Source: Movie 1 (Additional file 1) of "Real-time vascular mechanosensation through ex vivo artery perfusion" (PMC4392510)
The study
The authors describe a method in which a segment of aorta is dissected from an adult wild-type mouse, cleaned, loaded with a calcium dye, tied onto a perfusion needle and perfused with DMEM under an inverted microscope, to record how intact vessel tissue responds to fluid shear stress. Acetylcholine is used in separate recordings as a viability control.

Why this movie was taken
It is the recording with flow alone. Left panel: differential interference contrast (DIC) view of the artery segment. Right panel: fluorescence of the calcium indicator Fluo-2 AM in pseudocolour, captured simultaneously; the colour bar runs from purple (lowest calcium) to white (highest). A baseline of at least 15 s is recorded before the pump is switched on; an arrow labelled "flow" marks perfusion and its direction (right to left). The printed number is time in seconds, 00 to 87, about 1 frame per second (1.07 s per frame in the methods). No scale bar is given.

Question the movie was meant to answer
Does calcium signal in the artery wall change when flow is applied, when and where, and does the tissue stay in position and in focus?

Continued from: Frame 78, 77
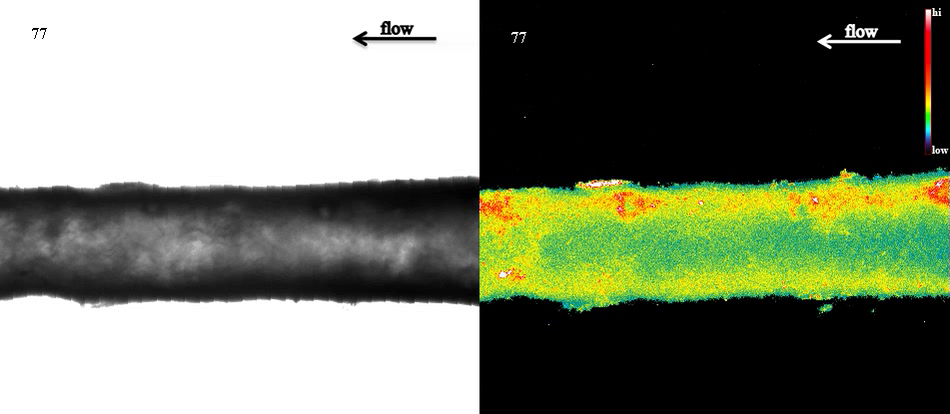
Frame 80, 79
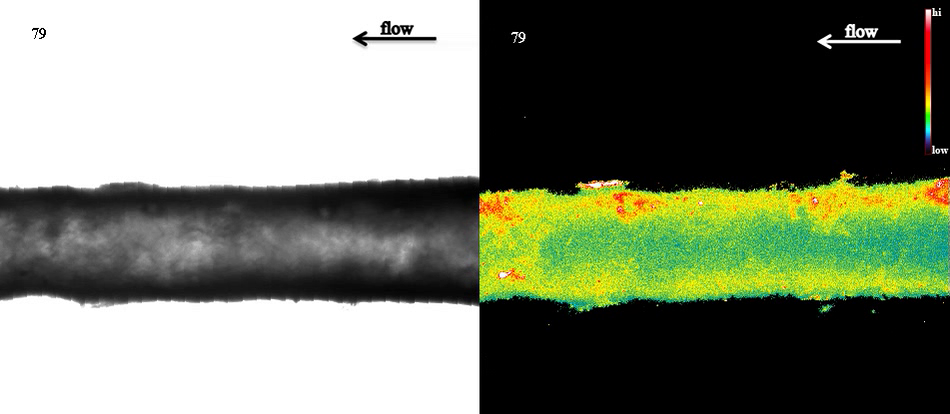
The artery wall shows no new calcium response about 64 s into perfusion, so its cells probably still keep calcium entry and removal near balance. Fluo-2 stays level within noise along the central axis and in the opposite flank. The strongly labelled flank looks at most marginally dimmer at 79 s, too little over 2 s to separate from noise or from the slow decline seen earlier. The high-signal patches keep their places and recruit no neighbours, although small or unsynchronised single-cell signals would still be hidden.

The dim rim along the strongly labelled flank is present at 78 s and gone at 79 s, while the opposite edge keeps its rim and the DIC outline stays fixed. The muscle has therefore not visibly narrowed the vessel. The dimmer central wall never drops out, so the display is probably masking this margin rather than edge cells losing calcium. The tissue remains in place and in focus.

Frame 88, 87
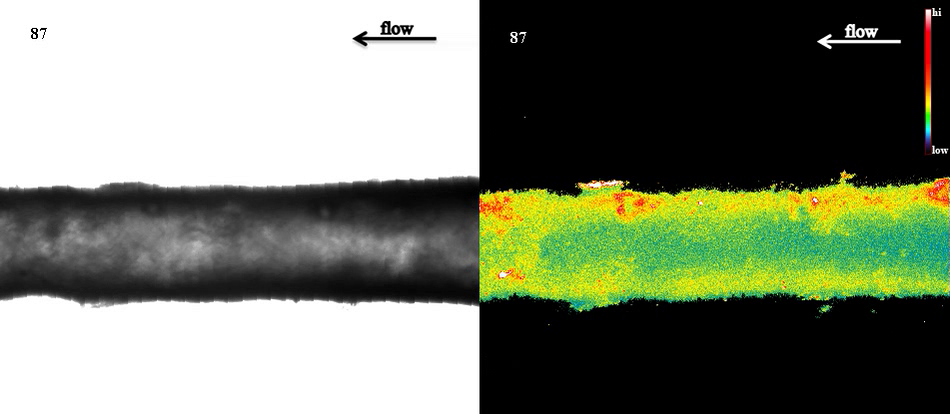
The artery wall ends the recording without a second calcium response, about 72 s after flow began. From 79 to 87 s the high-signal patches neither flash nor recruit neighbours, and Fluo-2 shows only a slight further sinking, to about 7% below its pre-flow level; bleaching or dye loss is as likely a cause as lower calcium. The strongly labelled flank's dim rim comes and goes several times while the wall inside it is unchanged, an effect of how the margin is displayed.

Across the movie, the one independent picture of raised calcium signal is the uneven flank rise at 17 s. The 19 s picture repeats it, the wall-wide brightening at 18 s is the 16 s picture at higher contrast, and the signal is near rest by 20 s. The 17 s pattern could reflect mechanosensitive entry at flow onset, but its source layer, peak, delay and decay are unresolved, and adaptation would need a second flow step to test.

The clearest response is mechanical: in DIC the wall deforms within a second of flow and ends about 1.4% wider upstream and 1.4% narrower downstream, after drifting sideways by about 2% of its diameter. The tissue stays in focus; active contraction or dilation is not shown.

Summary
In arteries generally, endothelial cells sense flow drag through mechanosensitive channels and other sensors. Calcium can then activate eNOS, whose nitric oxide relaxes the smooth muscle, while calcium within the muscle promotes contraction. This aorta rested from 0 to 14 s with a steady, uneven Fluo-2 signal: low along the axis, higher in the flanks, and highest in fixed patches. When the flow arrow appeared at 15 s, the wall deformed at once in DIC: it widened by about 1% upstream, and narrowed downstream by just over 2% at 20 s, before settling to about 1.4% wider and 1.4% narrower. This is probably passive strain. At 17 s Fluo-2 rose in both flanks, most at the upstream end of one, with little change in the centre. The wall-wide brightening at 18 s repeats the 16 s picture at higher contrast, and 19 s repeats the 17 s picture, so neither measures a peak or a decay. By 20 s the signal was near rest. It then sank slowly, to about 7% below its pre-flow level, with no second rise, wave or oscillation. The frames do not show which molecules acted, and no active effect on the muscle was demonstrated.

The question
The movie answers partly. Fluo-2 signal is raised in the flanks at 17 s and near rest by 20 s, but only one independent picture shows the rise. Frames 00, 17 and 20 carry this evidence; 18 and 19 do not add to it, and 55 and 87 show no later response. Whole-wall involvement, peak size and decay time are not established. The delay is uncertain too: wall movements appear in the fluorescence panel about 3 to 4 s after the same movements in DIC, so the panels are not exactly in step. The tissue stays in focus and nearly in position, but it deforms by 1 to 2% at flow onset and drifts sideways by about 2% of its diameter. Flicker of the dim margin does not explain the flank rise. The responding cell layer is unresolved, and drag is not separated from pressure or stretch.

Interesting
1. The flank rise at 17 s is uneven, so a uniform illumination change explains it poorly. It could be calcium entry where the wall is most strained, or deformation and focus altering the signal; I am unsure which. The original, unprocessed recording is needed first, because one picture recurs and another is a contrast-raised copy. The companion acetylcholine recording stays bright to the end but also repeats a long stretch, so it is a limited guide to timing. Then repeat with a co-loaded calcium-insensitive dye, calcium-free medium or GsMTx4, while recording pressure.

2. The wall moved before the fluorescence changed. I am confident of the deformation, since the acetylcholine recording shows nothing comparable, but its passive nature is a guess. Test by starting flow at constant pressure, and pressure without flow, in relaxed and in endothelium-denuded vessels.

3. The wall did not respond again during about 67 s of continued flow. I am confident that no large second rise occurred, but not that cells adapted. In rat carotid endothelium, flow-evoked calcium signals last as long as flow if external calcium is present [PMC5157078], so a response this brief would be unusual. Test flow steps and stop-restart cycles with single-cell imaging for unsynchronised signals.

